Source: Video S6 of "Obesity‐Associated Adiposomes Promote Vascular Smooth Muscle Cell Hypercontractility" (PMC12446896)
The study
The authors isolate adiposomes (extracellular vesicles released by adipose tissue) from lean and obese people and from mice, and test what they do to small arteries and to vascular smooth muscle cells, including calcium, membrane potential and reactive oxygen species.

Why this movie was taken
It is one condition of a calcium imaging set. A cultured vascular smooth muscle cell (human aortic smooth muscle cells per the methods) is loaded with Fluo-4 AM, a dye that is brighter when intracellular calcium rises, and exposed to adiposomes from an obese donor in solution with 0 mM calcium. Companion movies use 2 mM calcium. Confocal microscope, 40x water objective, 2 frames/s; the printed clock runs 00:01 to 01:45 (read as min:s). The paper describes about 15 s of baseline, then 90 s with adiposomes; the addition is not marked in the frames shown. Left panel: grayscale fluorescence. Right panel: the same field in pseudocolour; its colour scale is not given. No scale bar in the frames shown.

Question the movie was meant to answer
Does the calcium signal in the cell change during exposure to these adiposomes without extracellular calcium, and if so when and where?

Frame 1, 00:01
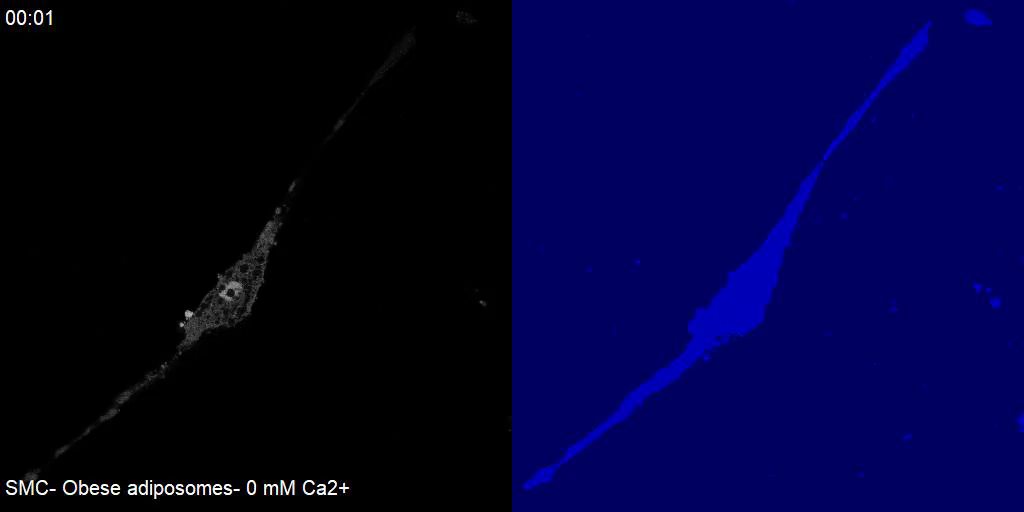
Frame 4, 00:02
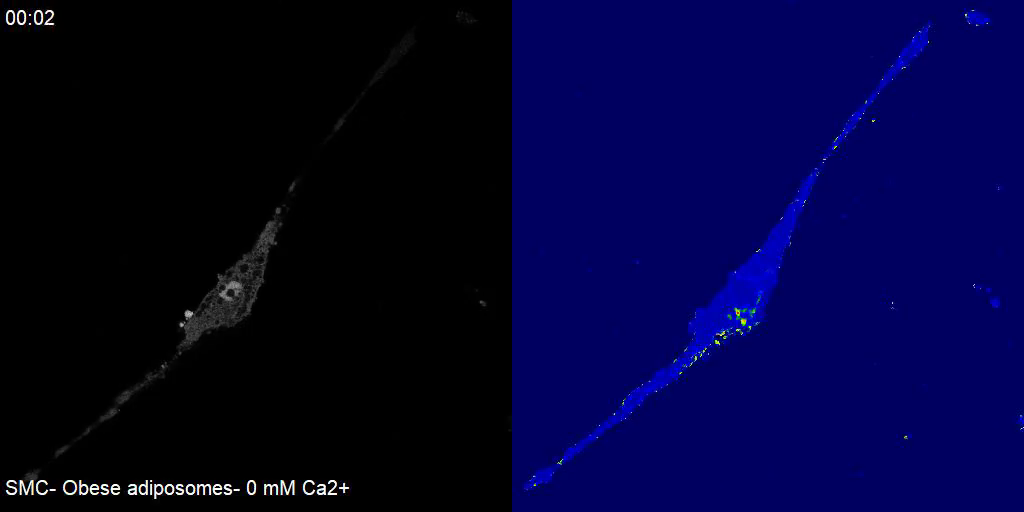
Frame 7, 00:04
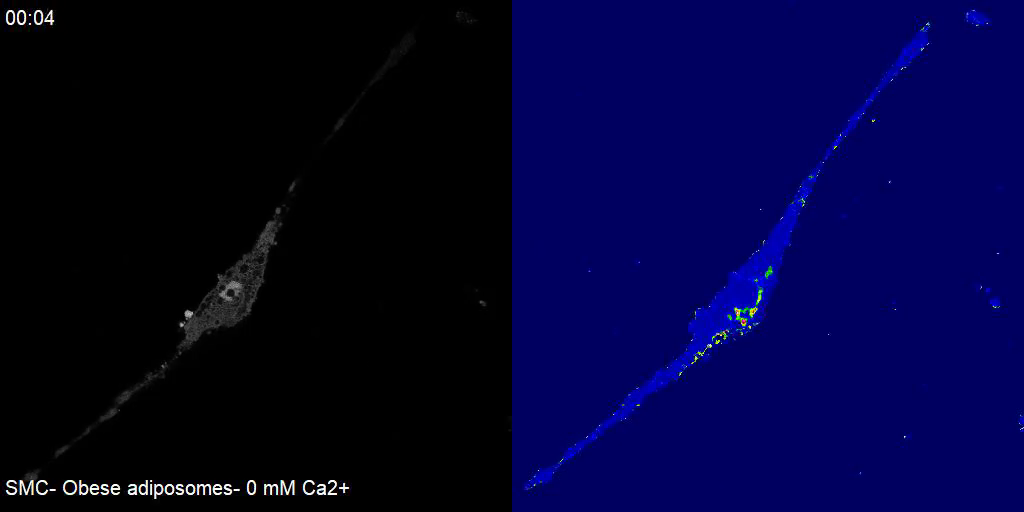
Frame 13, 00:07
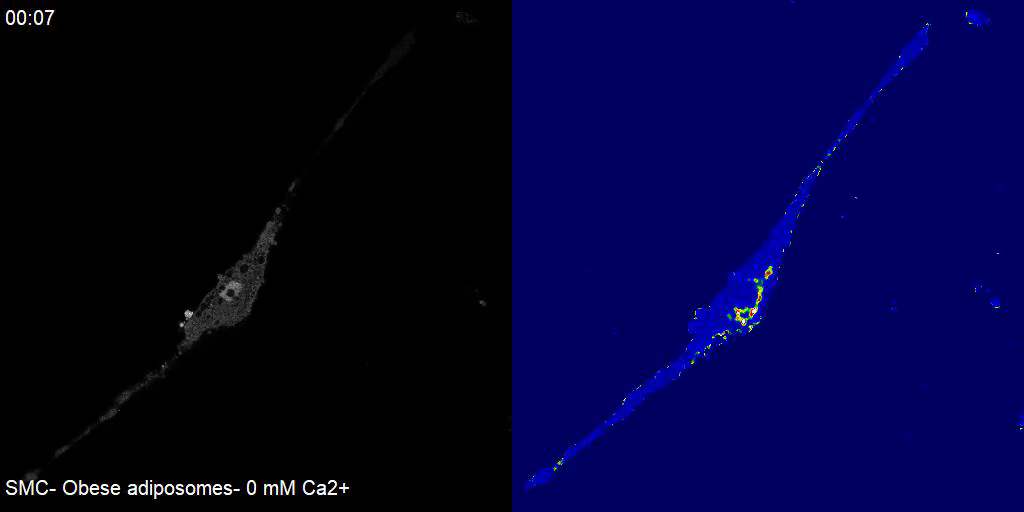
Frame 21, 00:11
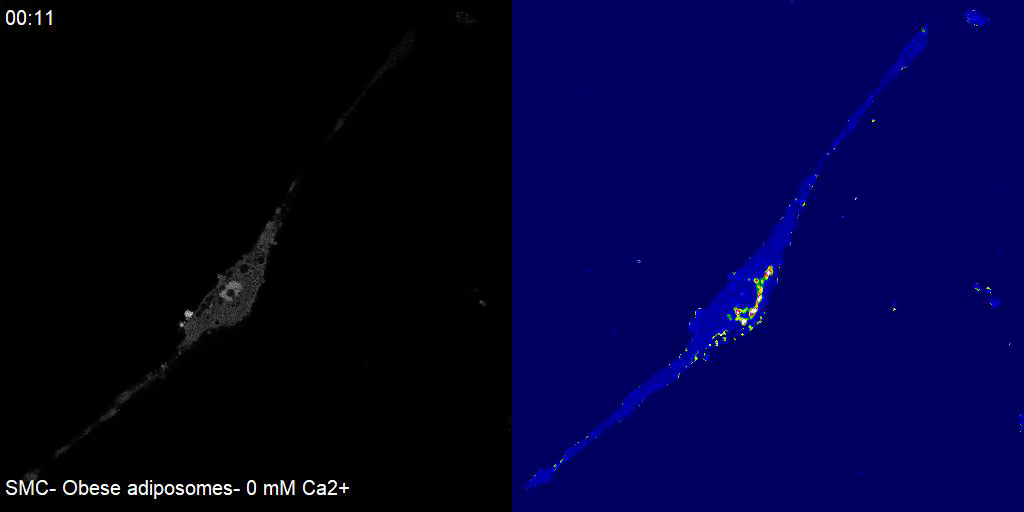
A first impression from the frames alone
A chain of vacuole-like gaps fills within seconds of the first frame, before adiposomes are due. Seen: sites that begin as dark gaps start to brighten between frames 1 and 4, form a loop, an arc and an upper patch by about frame 12, and level off near the brightness of the surrounding cytoplasm. This is the largest sustained local change in the cell, and it begins with the recording rather than with the described addition at about 00:15. Inference: the start of laser exposure, or handling just before it, may make a subset of vacuoles collapse, move or leave the focal plane. A different possibility is that acidic organelles holding dye lose their proton gradient and brighten, since fluorescein-type indicators are usually dimmed by acid. Either would be a non-cytosolic signal that can pass for calcium release in a ratio image.

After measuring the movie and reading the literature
Dark cell gaps fill before treatment begins
In one muscle cell in calcium-free solution, 12 of 23 dark pockets brightened to about the level of the surrounding cell fluid within about 8 seconds of the first frame, before the vesicles are due, so these coloured spots in the ratio panel look like refilled holes rather than calcium release.

Mechanism first: the deciding tests (z-stack, calcium-insensitive dye, BAPTA, bafilomycin, recording without addition) were not done, and the one geometric test possible here is inconclusive. What follows is one cell.

The cell in Video S6 is full of dark pockets that exclude Fluo-4. A chain runs below the bright, probably nuclear, patch and up the right side. Within seconds 12 of 23 automatically found pockets brighten, 11 of those 12 reaching 0.86-1.02 of local cytoplasm. This is visible in raw grayscale as well as in the ratio panel. Three obvious neighbours stay dark and nothing shifts in plane, so drift and whole-field defocus fail.

Filling is fastest at lower left (half-time about 2 s) and slower at right and top (4-4.5 s). Most sites show no lag, so the process was probably under way when recording began; three sites may lag briefly. Whether light, handling or calcium-free buffer started it is unknown.

Calcium release is unlikely: pockets rise to about cytosol level and stay, and the cytoplasm between them does not brighten. Two sites later overshoot to 1.13 and 1.25, which I cannot explain. I favour loss of dye exclusion (about 45%). Six of 7 usable outlines keep their radius as contrast halves, one falls to 0.76, and 10 of 17 fits were too poor to use. That argues against shrinkage, but vacuoles leaving a thick optical section would look nearly the same, so a local axial movement keeps about 33%. The first reader's observation holds; its causes are listed fairly, but the laser trigger is untested and the acidity idea is less favoured.

No other opened movie shows it: 0 of 15 equally deep gaps in four movies, and a fifth has none, against 12 of 20 here. Those cells are hardly vacuolated, so nothing follows about calcium-free solution, obese adiposomes or laser dose.

Figure 5C prints the chain without comment while the text calls signalling abolished. If the spots are refilled holes, they do not contradict that statement. F0 is the mean of the first ten frames, when these pockets are changing, so boxes placed on them would have an unstable baseline; whether the plotted boxes were is unresolved. Light-triggered endosome disruption ending level with its surroundings is known with a photosensitiser, and dye-excluding vacuoles are known. What remains is a modest imaging caution from one cell.

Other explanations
1. Local axial shift or tilt: about 33%. For: the thick-section simulation fits the nuclear hole (radius 4.06 to 3.74 at about half contrast) and the lower site; the neck dims 43.8 to 38.9 by frame 20. Against: adjacent gaps, local texture and cell edges unchanged. 2. Collapse or shrinkage: about 10%. Fits the 1 of 7 outline that falls to 0.76; the other 6 do not shrink. 3. Loss of acidity brightening dye already inside: about 8%. Nothing fixes its endpoint at cytosol level, but the two late overshoots would suit it, and it may be a first step. 4. Calcium release: about 3%. Mostly monotonic, lasting, confined to former gaps; cytosol between them does not brighten. No calcium-free-dye control exists. 5. Compression or display artefact: about 1% for the filling; but the vivid colour comes from dividing by a dark first frame (ratio panel is uniform at frame 1).

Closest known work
Nearest opened: PMC4685267 (passages): light-triggered endosome disruption in seconds to minutes; FAM dye brightens first as pH rises, then equals its surroundings. Same: timescale, fluorescein-type dye, levelling with cytosol. Differs: added photosensitiser and bright endosomes emptying rather than dark gaps filling. PMC11599563 (passages): LAMP-1 vacuoles exclude calcein, fluorescein and AM dyes and disappear gradually in isotonic medium; no filling in seconds reported in what I read. PMC11853634 (passages): laser scanning reshapes stained mitochondria in fibroblasts. PMC2835761 (one passage): fluo-4 causes artefactual calcium spikes in neurons. PMC6023832 (abstract only): endocytic vacuoles can rupture in acinar cells. PMC12446896: source paper. Left as new: only the unprompted regional filling in one Fluo-4-loaded smooth muscle cell, and that it falls in the F0 window.

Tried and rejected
Drift and whole-field defocus: rejected. Bleaching: wrong sign. Repeated frames: none. Travelling front: not shown, only graded rates. Constant outline as proof of filling: withdrawn; 10 of 17 fits unusable and 1 of 7 usable shrinks. Dye conservation: non-site pixels fall 8,549 and sites gain 12,637 by frame 20, but bleaching confounds it. Match of the green Figure 5F trace to a filling site: not reproduced. Lower-process texture: discarded, mask probably includes caption text.

